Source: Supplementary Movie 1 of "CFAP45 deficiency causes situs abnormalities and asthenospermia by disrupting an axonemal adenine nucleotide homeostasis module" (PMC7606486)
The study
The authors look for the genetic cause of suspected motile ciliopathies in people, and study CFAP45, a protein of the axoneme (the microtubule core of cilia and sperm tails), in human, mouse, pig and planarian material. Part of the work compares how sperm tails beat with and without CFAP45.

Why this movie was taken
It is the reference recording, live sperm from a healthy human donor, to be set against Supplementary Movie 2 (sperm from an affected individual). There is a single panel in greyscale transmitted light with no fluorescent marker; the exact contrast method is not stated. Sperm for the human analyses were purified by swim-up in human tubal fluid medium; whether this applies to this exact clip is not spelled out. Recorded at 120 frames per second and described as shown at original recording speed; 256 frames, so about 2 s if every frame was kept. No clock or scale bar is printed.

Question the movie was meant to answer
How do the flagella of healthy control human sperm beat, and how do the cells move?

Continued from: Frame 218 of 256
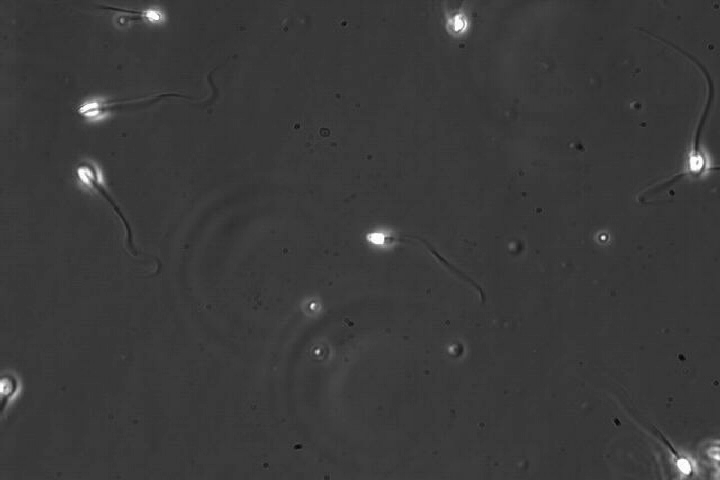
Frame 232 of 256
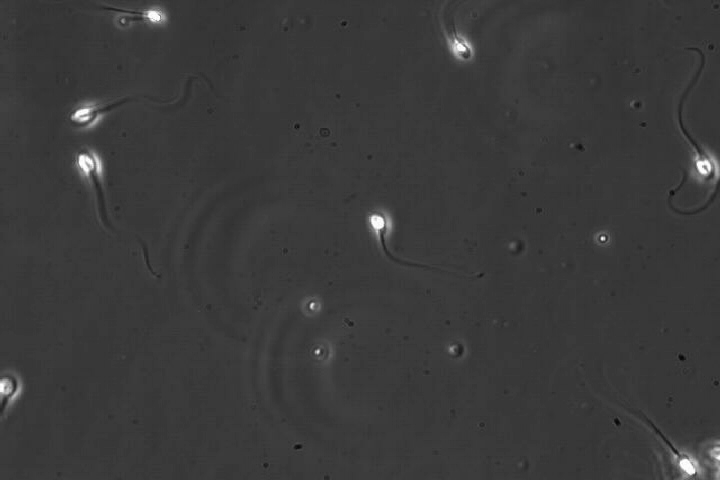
The axoneme of the mid-field cell completes another half-beat in about 0.1 s, if every frame was kept, and most of its work redirects the cell. The arch behind the midpiece runs tipward and hooks at the tip while an opposite bend follows. The head moves fastest during this handover, by well over half a head length, mostly sideways. It then almost stops and pivots as the new bend tightens into a J, ending nearly at right angles to its starting direction. As in the earlier J-shaped phase of the particle's cell, a dominant proximal bend mainly turns the cell, probably because no matching distal bend balances the sideways force.

The left-hand tail releases its hook and builds an S, whose middle fades while its distal end stays sharp, as its head gains about half a length; this repeats its out-of-plane beat. The upper-left kink again opens into tipward curves, with a small advance. The top sperm advances about one head length, then slows. The right-hand tail changes from an arc to an S with little progress. The folded-tail cell remains immotile.

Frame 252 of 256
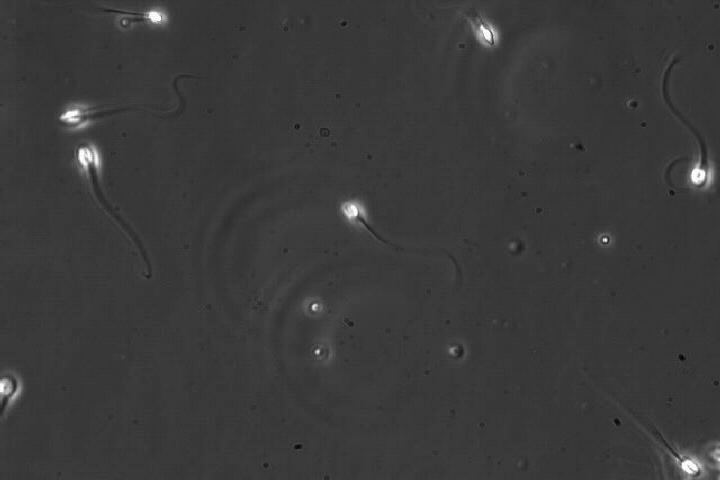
The mid-field cell's axoneme now passes its J-shaped bend tipward, so a bend that had mainly turned the cell begins to propel it. Over about 0.06 s, if every frame was kept, the bend tightens into a distal hook while an opposite arch rises behind the midpiece, and the head advances by most of a head length. So the J only turns the cell while it stays proximal. The head then stalls and dips sideways as the arch moves along the tail. As the curve behind the midpiece reverses again, roughly 0.11 s after the last reversal, the head swings nearly a head length, mostly sideways. It narrows, then broadens, and the mid-tail fades while the tip stays visible, fitting rolling with an out-of-plane beat.

The left-hand tail's missing middle reappears, confirming that it had only left focus. The upper-left cell gains about half a head length as its waves flatten and redevelop; the top sperm drifts mainly sideways. The folded-tail cell remains immotile.

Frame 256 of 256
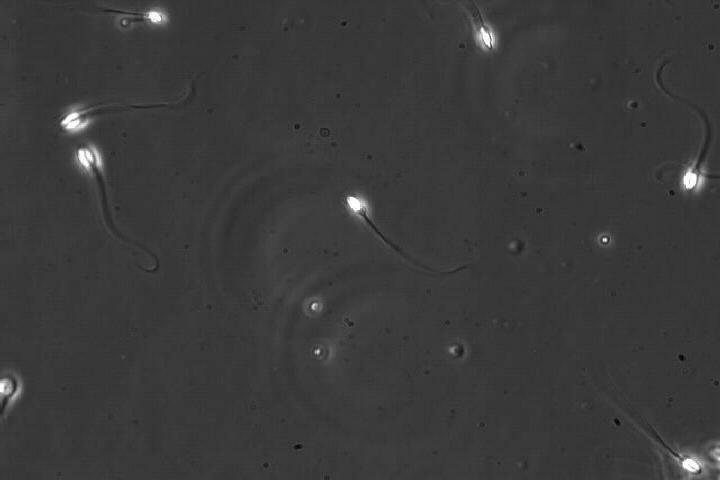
The mid-field cell's axoneme clears its old distal bend, leaving one shallow arch along most of the flagellum. In about 0.03 s, if every frame was kept, the distal curve flattens and runs off the tip. The head moves roughly a third of its length, mostly sideways. The faded mid-tail sharpens as the head narrows, again fitting rolling with an out-of-plane beat.

The right-hand sperm deepens its proximal bend while the distal one moves tipward, and its head gains about half a head length, partly sideways. The departed cell's tail now shows on both sides of this head without visibly deflecting it, favouring overlap in depth. The left-hand hook widens with almost no progress, the upper-left tail straightens behind a distal curve, and the folded-tail cell stays immotile.

Overall, this control shows tipward bends, probable rolling and uneven progress. The visible waveform repeated about 3.4 times per second in the particle's cell and 4.7 in the mid-field cell, well below the roughly 20 per second of tethered human sperm at 37 °C [PMC5680276]. Rolling can distort the apparent rhythm of a projected tail [PMC8249298]; a cool sample or dropped frames also remain possible.

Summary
In these human sperm, axonemal dyneins slide neighbouring doublets. Because the doublets are tethered, sliding becomes bending, and drag on tipward-travelling bends pushes each cell head-first. Times assume every frame was kept. New bends rose behind the midpiece while older ones ran off the tip. The visible waveform repeated about every 0.29 s (3.4 per second) in the cell beside the round particle and every 0.21 s (4.7 per second) in the cell below it. Bends on the same visible side sometimes followed each other within about 0.1 s, so rolling probably hides some reversals and the true beat may be faster.

The cell beside the round particle alternated recoil (0.5–0.56 s) with recovery (0.56–0.66 s) and left the field by 1.55 s. The cell below it crossed to mid-field by 2.1 s, covering about two flagellum lengths despite stalls and turns. The upper-left cell's small steps added up to slightly more than a flagellum length; the left-hand cell covered about two thirds. Tails repeatedly faded or foreshortened as heads changed outline, so the beat was probably three-dimensional, with rolling. The folded-tail cell and a cell at the left edge stayed immotile throughout; one in the lower corner only shifted slowly.

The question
The movie answers the question clearly in kind but only partly in numbers. Control flagella carry bends from behind the midpiece to the tip, and most cells that can be followed advance head-first with side-to-side head swing. Frames 1–33 show nearly a full cycle, 58 shows old and new bends coexisting, and 68–80 show recoil then recovery. Comparing frames 1, 68, 134, 187 and 256 shows sustained progress. Cells differ in rhythm, waveform and speed, and at least two are immotile.

Without a scale bar, speed can be given only as about 0.9 flagellum lengths per second for the cell that reached mid-field. Beat rate depends on uncertain timing and on rolling: tethered human sperm at 37 °C beat at about 20 per second [PMC5680276], and the projected tail of a rolling sperm can carry extra frequencies from the roll [PMC8249298]. Few cells are followed, and this clip alone cannot show what CFAP45 contributes.

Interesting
1. Tails foreshorten, or lose their middle while the tip stays visible (frames 101–103, 207–209, 232), and the middle returns. In the particle's cell, two bends in a row can curve to the same side (frames 43–47, 142–147, 181–187). The beat very probably leaves the viewing plane, and a roll between successive bends is the likeliest cause. Head and tail need not turn rigidly together. Fast multi-plane or holographic imaging would give the handedness and the true beat rate.

2. The left-hand cell repeatedly holds a distal hook for some 0.07 s, then releases it (frames 47–55, 102–110). Its head swings about every 0.2 s, so it is not simply a slow beater. Dynein switching may be delayed distally, perhaps through local calcium or ATP supply, the surface may hinder the tip, or rolling may only make the bend look fixed. The hold is fairly certain, the cause a guess. Calcium imaging, metabolic inhibitors and three-dimensional recording away from surfaces would separate these.

3. The immotile cell at the top edge has two limbs running back from its bright head: a long one, and a short one ending in a small round body (frames 1–256). The tail may be folded back, or the short limb may be retained cytoplasm, swelling or attached debris. I am sure of the immotility, not of the structure or cause. Viability staining, varied osmolality and electron microscopy would test it.

